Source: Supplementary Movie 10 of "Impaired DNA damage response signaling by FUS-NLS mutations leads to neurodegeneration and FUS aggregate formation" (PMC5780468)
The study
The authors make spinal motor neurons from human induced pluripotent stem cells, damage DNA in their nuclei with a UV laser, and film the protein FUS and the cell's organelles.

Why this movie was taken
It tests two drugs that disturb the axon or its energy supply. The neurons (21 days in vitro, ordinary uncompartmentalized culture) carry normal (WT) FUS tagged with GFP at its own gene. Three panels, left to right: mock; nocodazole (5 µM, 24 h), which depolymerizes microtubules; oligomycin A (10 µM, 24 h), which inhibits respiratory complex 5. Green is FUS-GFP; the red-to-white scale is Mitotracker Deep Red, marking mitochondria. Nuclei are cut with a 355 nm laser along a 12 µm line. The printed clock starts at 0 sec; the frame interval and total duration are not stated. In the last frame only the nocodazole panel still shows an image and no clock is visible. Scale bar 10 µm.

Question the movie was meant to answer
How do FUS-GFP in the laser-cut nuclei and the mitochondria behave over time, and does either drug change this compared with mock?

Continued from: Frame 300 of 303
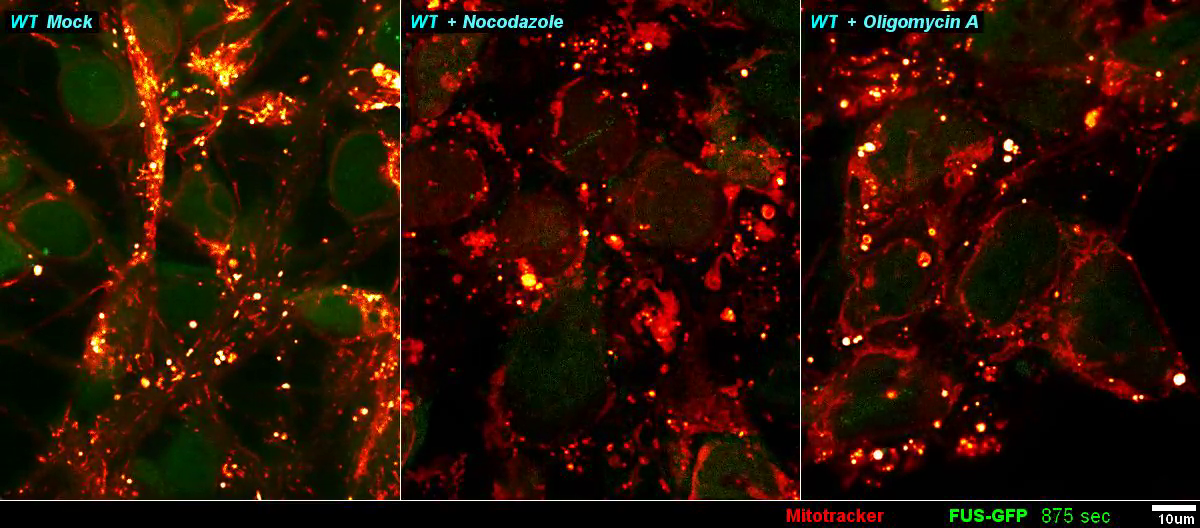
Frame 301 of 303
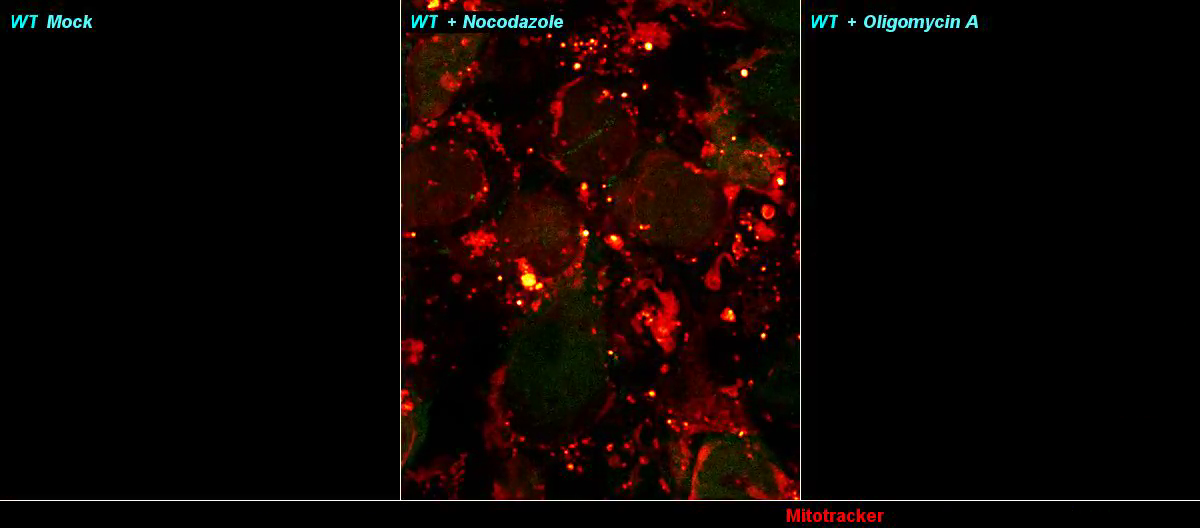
The nocodazole-treated neurons show no visible change. The upper nucleus still holds a faint, beaded line of FUS-GFP, while its neighbours and the large lower nucleus stay diffuse apart from a few specks, so a little FUS remains at the lesion, probably where some docking sites persist. Mitochondrial clumps, rings and hooks keep their places around these nuclei, as expected without microtubule tracks, though one frame step is too short to test motility. The mock and oligomycin panels are blank, presumably because their recordings have ended, so the lost signal there says nothing about FUS or mitochondria, and their last readable state is at 875 seconds.

The comparison across conditions therefore closes with nearly all lines gone in each. A faint beaded line in one nocodazole nucleus and a few bright beads in one mock nucleus remain unresolved, and GFP bleaching could account for part of the loss wherever no diffuse signal returned.

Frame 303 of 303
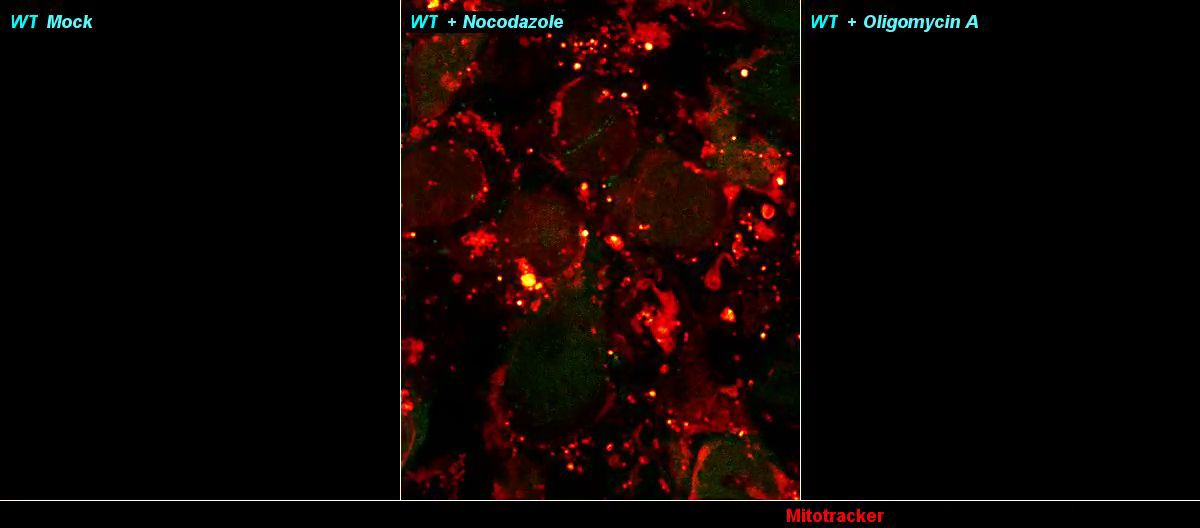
The nocodazole-treated neurons again show no visible change. The upper nucleus keeps its faint, beaded line of FUS-GFP at the same place and strength, so a small fraction of FUS stays bound at the lesion, while the other nuclei remain diffuse and the mitochondrial clumps, rings and hooks hold their positions. Because the line neither fades nor spreads here, these last steps cannot separate slow repair from weak residual binding or bleaching.

The movie as a whole answers its question mainly in one direction: with microtubules depolymerized or complex 5 blocked for 24 h, the directed mitochondrial runs seen in mock are almost absent, yet wild-type FUS still loads onto cut DNA and nearly all of it leaves. Disturbing the axon or its energy supply is therefore not enough to abolish the nuclear FUS response. Smaller kinetic differences are not excluded: FUS lines appeared a few seconds later under both drugs and faded soonest in oligomycin, but each condition is a handful of nuclei from one dish, with unequal FUS-GFP, bleaching and display saturation.

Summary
FUS, mostly nuclear in these motor neurons, binds laser-cut DNA, holds there, then leaves. Nuclei are cut one after another from about 1 to 33 s, each marked by a sudden loss of a quarter to two thirds of its diffuse FUS-GFP, probably UV bleaching. Setting aside one mock nucleus at the image edge, lines appear 6–10 s after the cut in mock, 9–12 s in nocodazole and 10–13 s in oligomycin. By 60–85 s most are at their peak, and by 119 s most have begun a slow decline, though saturation hides it in the brightest. All oligomycin lines are half gone by about 230 s, the mock ones at 305–725 s, and nocodazole ones anywhere from 110 to 570 s. Diffuse signal returns in several nuclei, indicating release. By 875 s only a weak oligomycin trace, a faint nocodazole line and a few beads in one mock nucleus remain. Poly(ADP-ribose) made by PARP1 and removed by PARG is the probable docking cycle; it is not visible here, but in a companion movie of the same study a PARP1 inhibitor leaves cut wild-type nuclei without a line. Some mock mitochondria make directed runs of several micrometres along neurites, almost never seen under either drug; most mitochondria in all panels stay near their starting places, with local reshaping.

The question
Neither drug abolishes FUS recruitment or release, although directed mitochondrial runs, about three dozen in mock over the first 155 s, are all but absent under both. Frames 10–20 show loading begin in each condition, frames 80–120 the plateau and its end, and frames 177–300 release. The movie answers the qualitative question clearly but the kinetic one only partly. Loading is a few seconds later in both drugs, and oligomycin lines fade soonest, but these are five to seven nuclei from one dish each, with unequal FUS-GFP, bleaching and saturation, and the delays lie in the range reported for untreated cells (about 13 s on average, PMC10971167). Late holders occur in mock as well as nocodazole. After 155 s frames come every 5 s, too coarse to follow fast mitochondria. Frames 301–303 show only nocodazole and allow no comparison.

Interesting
FUS lines come apart in two ways. Mock lines stay about 1.2 µm wide and break into beads that shrink in place, clearest at 260–720 s; several drug-treated lines instead widen to 2–3 µm while turning into fine specks, though others stay narrow. Beads may be slowly repaired breaks or FUS condensates; widening may be loosened chromatin, FUS spreading or a focal change. The shapes are certain, their causes are not. Co-imaging a histone and a repair marker such as 53BP1, and bleaching single beads to measure exchange, would help.

Neighbouring nuclei release FUS at very different times: in nocodazole, one line vanishes by about 225 s while another leaves a trace to the end, and one mock nucleus holds almost its whole line to 530 s. Repair capacity, lesion load or FUS level could differ. I am confident of the spread. Calibrated cuts, a PARG inhibitor and cell-by-cell FUS measurement would test this, and would show whether faster oligomycin release is real.

Mitotracker dims steadily in oligomycin and nocodazole from the first 20 s, the bright mitochondria losing about a third of their display signal by 119 s and half by the end, while mock stays level. This could mean falling membrane potential, but bleaching under unequal imaging settings is also possible. Confidence in the cause is low. A potential-sensitive dye such as TMRM, with uncut, equally imaged controls, would separate these.

